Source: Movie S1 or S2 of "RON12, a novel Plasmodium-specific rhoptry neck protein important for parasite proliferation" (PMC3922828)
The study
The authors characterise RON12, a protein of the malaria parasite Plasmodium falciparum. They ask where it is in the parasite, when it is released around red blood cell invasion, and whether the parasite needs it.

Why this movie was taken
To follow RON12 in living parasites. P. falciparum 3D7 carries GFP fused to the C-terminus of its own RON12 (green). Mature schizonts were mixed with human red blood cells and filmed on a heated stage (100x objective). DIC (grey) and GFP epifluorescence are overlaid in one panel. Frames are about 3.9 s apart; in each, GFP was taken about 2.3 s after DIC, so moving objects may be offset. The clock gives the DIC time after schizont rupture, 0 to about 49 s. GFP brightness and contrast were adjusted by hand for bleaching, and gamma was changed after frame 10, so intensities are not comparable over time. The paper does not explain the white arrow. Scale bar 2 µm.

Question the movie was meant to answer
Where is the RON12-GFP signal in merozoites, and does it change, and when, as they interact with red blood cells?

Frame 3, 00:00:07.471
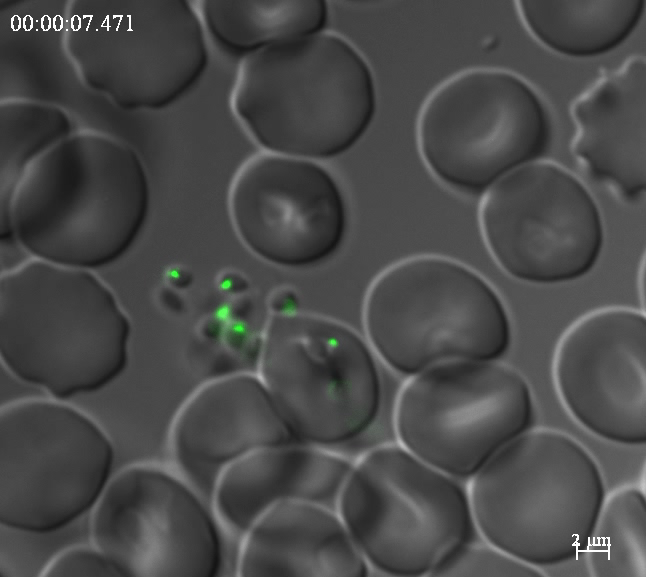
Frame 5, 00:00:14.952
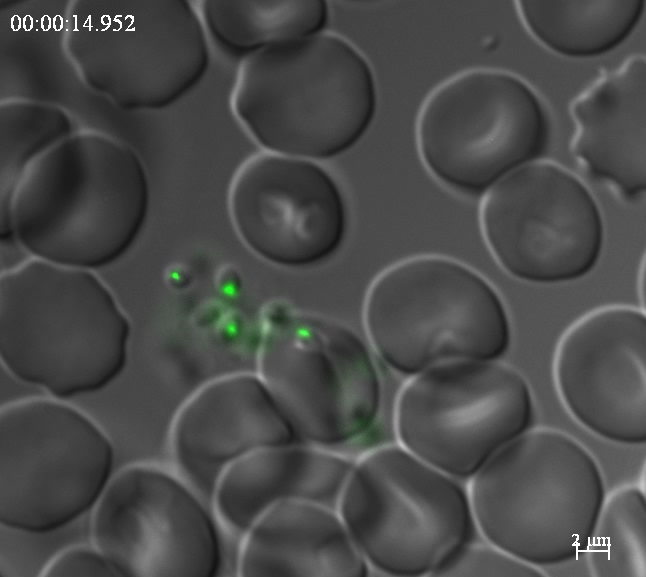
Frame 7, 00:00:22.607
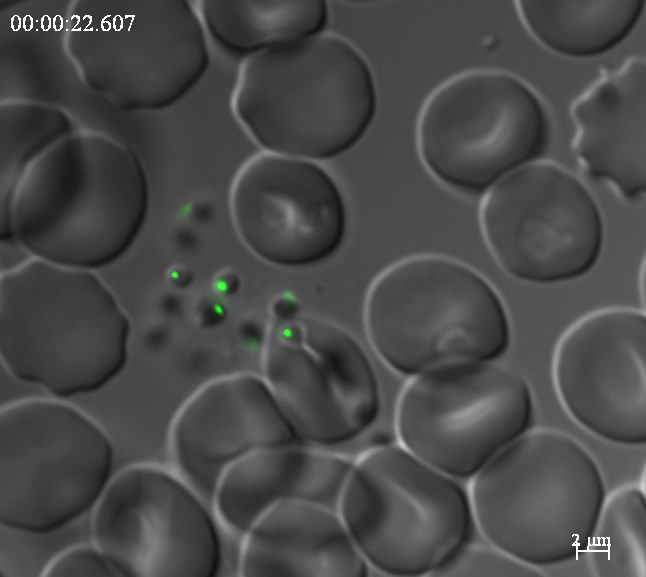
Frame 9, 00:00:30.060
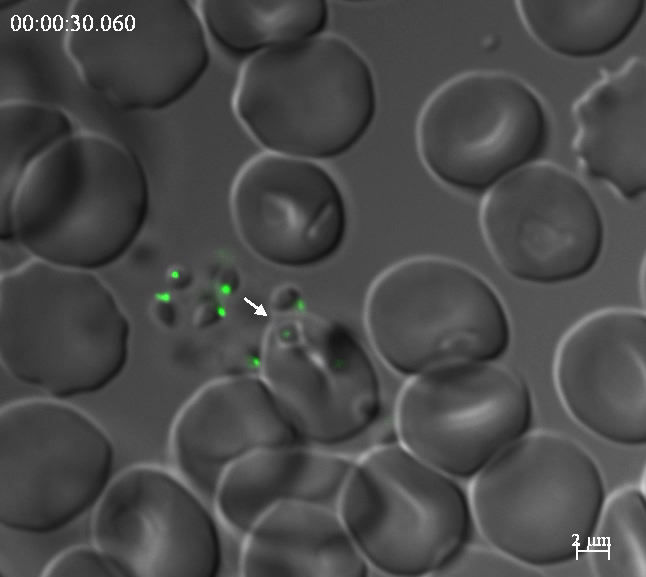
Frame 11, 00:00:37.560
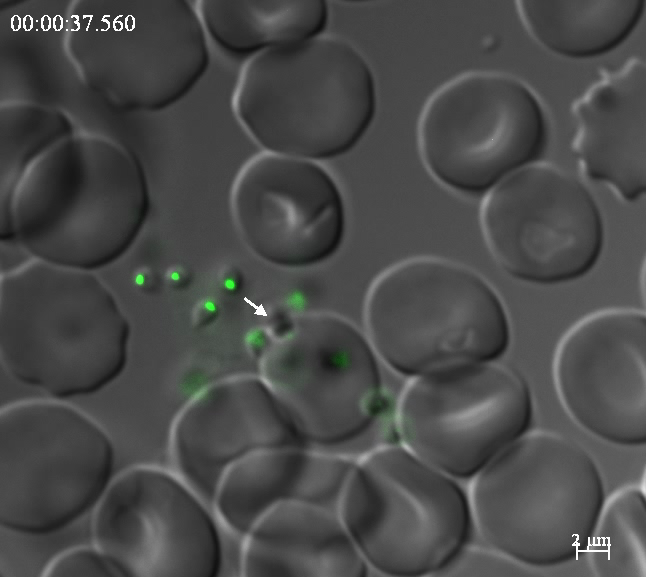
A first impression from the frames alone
The RON12 focus stops first, then the parasite body swings over it as the signal dims. Frames: from 18.9 s the RON12 focus stays at nearly one spot on the host. The rimmed body first lies beside it, on the crease side, but by 30 s the rim is centred on the focus. The parasite therefore seems to pivot around its apex, not carry the apex along. Established: merozoites must reorient so that the apex faces the host before junction formation. Inference: an anchored apex with the body rising end-on would be direct evidence of reorientation. It would also place RON12 deeper than the body, so some of the fourfold dimming may be geometry, not release. The notes treat fixation and dimming separately and do not report this pivot.

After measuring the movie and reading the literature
Parasite's apparent pivot is partly camera delay
In one malaria parasite the glowing tip stops on a red blood cell and the body then centres over it, but at least a third of the apparent swing could come from a delay between the two cameras' images, and what remains fits the known step of turning tip-first before entry.

Before a malaria merozoite can enter a red cell its apical end must face the host. The proposal was that this movie shows the turn: the RON12-GFP spot stops, the body swings over it, and the spot dims. The decisive tests, simultaneous channels and depth, cannot be run on this file, and the pattern did not repeat in the other movie (0 of 1). All that follows concerns one parasite.

The stop is seen. The spot moved about 1.2 µm between frames 5 and 6, then stayed within 0.19 µm until frame 10, with drift of about 0.1 µm or less. The body does end nearly centred on it: raw separation goes from 1.11 µm in frame 6 to 0.33 in frame 7 and 0.17 in frame 9.

The largest change, between frames 6 and 7, is unreliable. GFP followed DIC by about 2.3 s while the parasite was moving fast. Moving the spot to the DIC times gives 0.43, 0.43, 0.40 and 0.14 µm for frames 6 to 9: no swing until late. Moving the body to the GFP times gives 0.74, 0.36, 0.23 and 0.17 µm: an early swing survives. Neither can be preferred from the data. They share one result, that separation decreases by frame 9, so lag inflates the swing but need not account for all of it.

The late step, about 0.25 µm, is larger than any of 12 steps in three free merozoites, and frame 9 is nearly round, as for an egg-shaped cell seen end-on. Against this, frame 8's rim is indistinct, a 2-pixel rim error makes the step indistinguishable from zero, and a relaxing host fold could shift the fit.

The dimming is local: 4.8-fold from frame 7 to 9 while free merozoites change little, without broadening. Tilt is unlikely to be its main cause, and edge-on Movie S1 also dims while its tip moves inward. Release is possible but untested, since the display was adjusted and clipped; frame 10's broad spot may be defocus.

The paper reports a resting phase and a persistent apical spot, not a body-versus-tip track; Fig. 5 shows the other movie, and Figs 3, 4, S1 and S2 show fixed cells or the tagged line. Apical reorientation at the contact site lasting about 10 s is known, as is a parasite pulling back with only its apex attached. What is left as new is a separate view of apex and body in one parasite; an anchored pivot is possible, not shown.

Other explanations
Probabilities overlap; 1-3 are alternatives for the motion.

1. Lag plus measurement error only, no pivot. For: moving the focus to DIC times makes frames 6-8 equal; the later step vanishes with 2 px rim error. Against: moving the body to GFP times leaves 0.74 to 0.36 µm; focus is still in frames 8-9. About 25%.

2. Anchored-apex pivot through frames 6-9 as first written. For: focus still from 21 s; body interpolation gives a steady decline 0.74, 0.36, 0.23, 0.17 µm. Against: 0.74 µm exceeds the largest free offset measured, 0.45 µm; the other correction shows no early swing; Movie S1 differs. About 25%, the remainder of the tilt reading being a late, small tilt at frames 8-9 (about 35%).

3. Relaxation of the host fold shifts the fitted rim. For: the rim is continuous with the crease and the crease-side edge moves most. Against: the rim encloses a merozoite-sized dark body and the focus. About 15% alone, and may coexist.

4. Dimming mainly by tilt or defocus. For: broad frame-10 halo. Against: no broadening in frames 7-9; edge-on Movie S1 also dims. Below 15%.

5. Dimming mainly by bleaching or display. Against: free merozoites hold roughly steady. Below 10%; clipping may still exaggerate it.

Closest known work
Nearest: PMC3515438 (passages opened). P. falciparum and P. yoelii in transmitted light; deformation, then apical reorientation ('resting phase') of about 10 s at the contact site. Same step and similar duration. Left as new: only a separate apex and body track, in one parasite.

PMC8206130 (opened): model with an anchored apical tip and a recoil where the parasite pulls back with only its apical end attached. Same: fixed apex, moving body. Differs: pull-back in 3D, not a swing over the apex.

PMC4344246 (opened): live reorientation; the apical end could not be distinguished in bright field.

PMC7269671 (opened): simulated alignment by stochastic bonds and membrane deformation.

PMC8321122 (opened): PhIP or GAPM2 loss blocks alignment, judged with apical markers on attached merozoites.

PMC13212327 (opened): review of gliding and reorientation.

PMC8331178, PMC2816683: search results only.

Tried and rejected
Focus interpolation as proof that lag explains most of the swing: withdrawn, because interpolating the body instead leaves 0.74 to 0.36 µm between frames 6 and 7. Free-merozoite jitter as an objection to the frame 8-9 step: withdrawn, 0 of 12 steps reach 0.25 µm. Body fit in frame 5: ran to the search boundary. Angular rim radii: hit search limits, used only to flag frame 8. Body fit in Movie S1: jumped between edges, replaced by eye. Duplicate frames: none between successive frames. Drift: at most about 2.5 px over the movie. Radial profiles: cannot tell frame 10's halo from peripheral signal. Not possible: simultaneous channels, z-stack, unadjusted intensities.

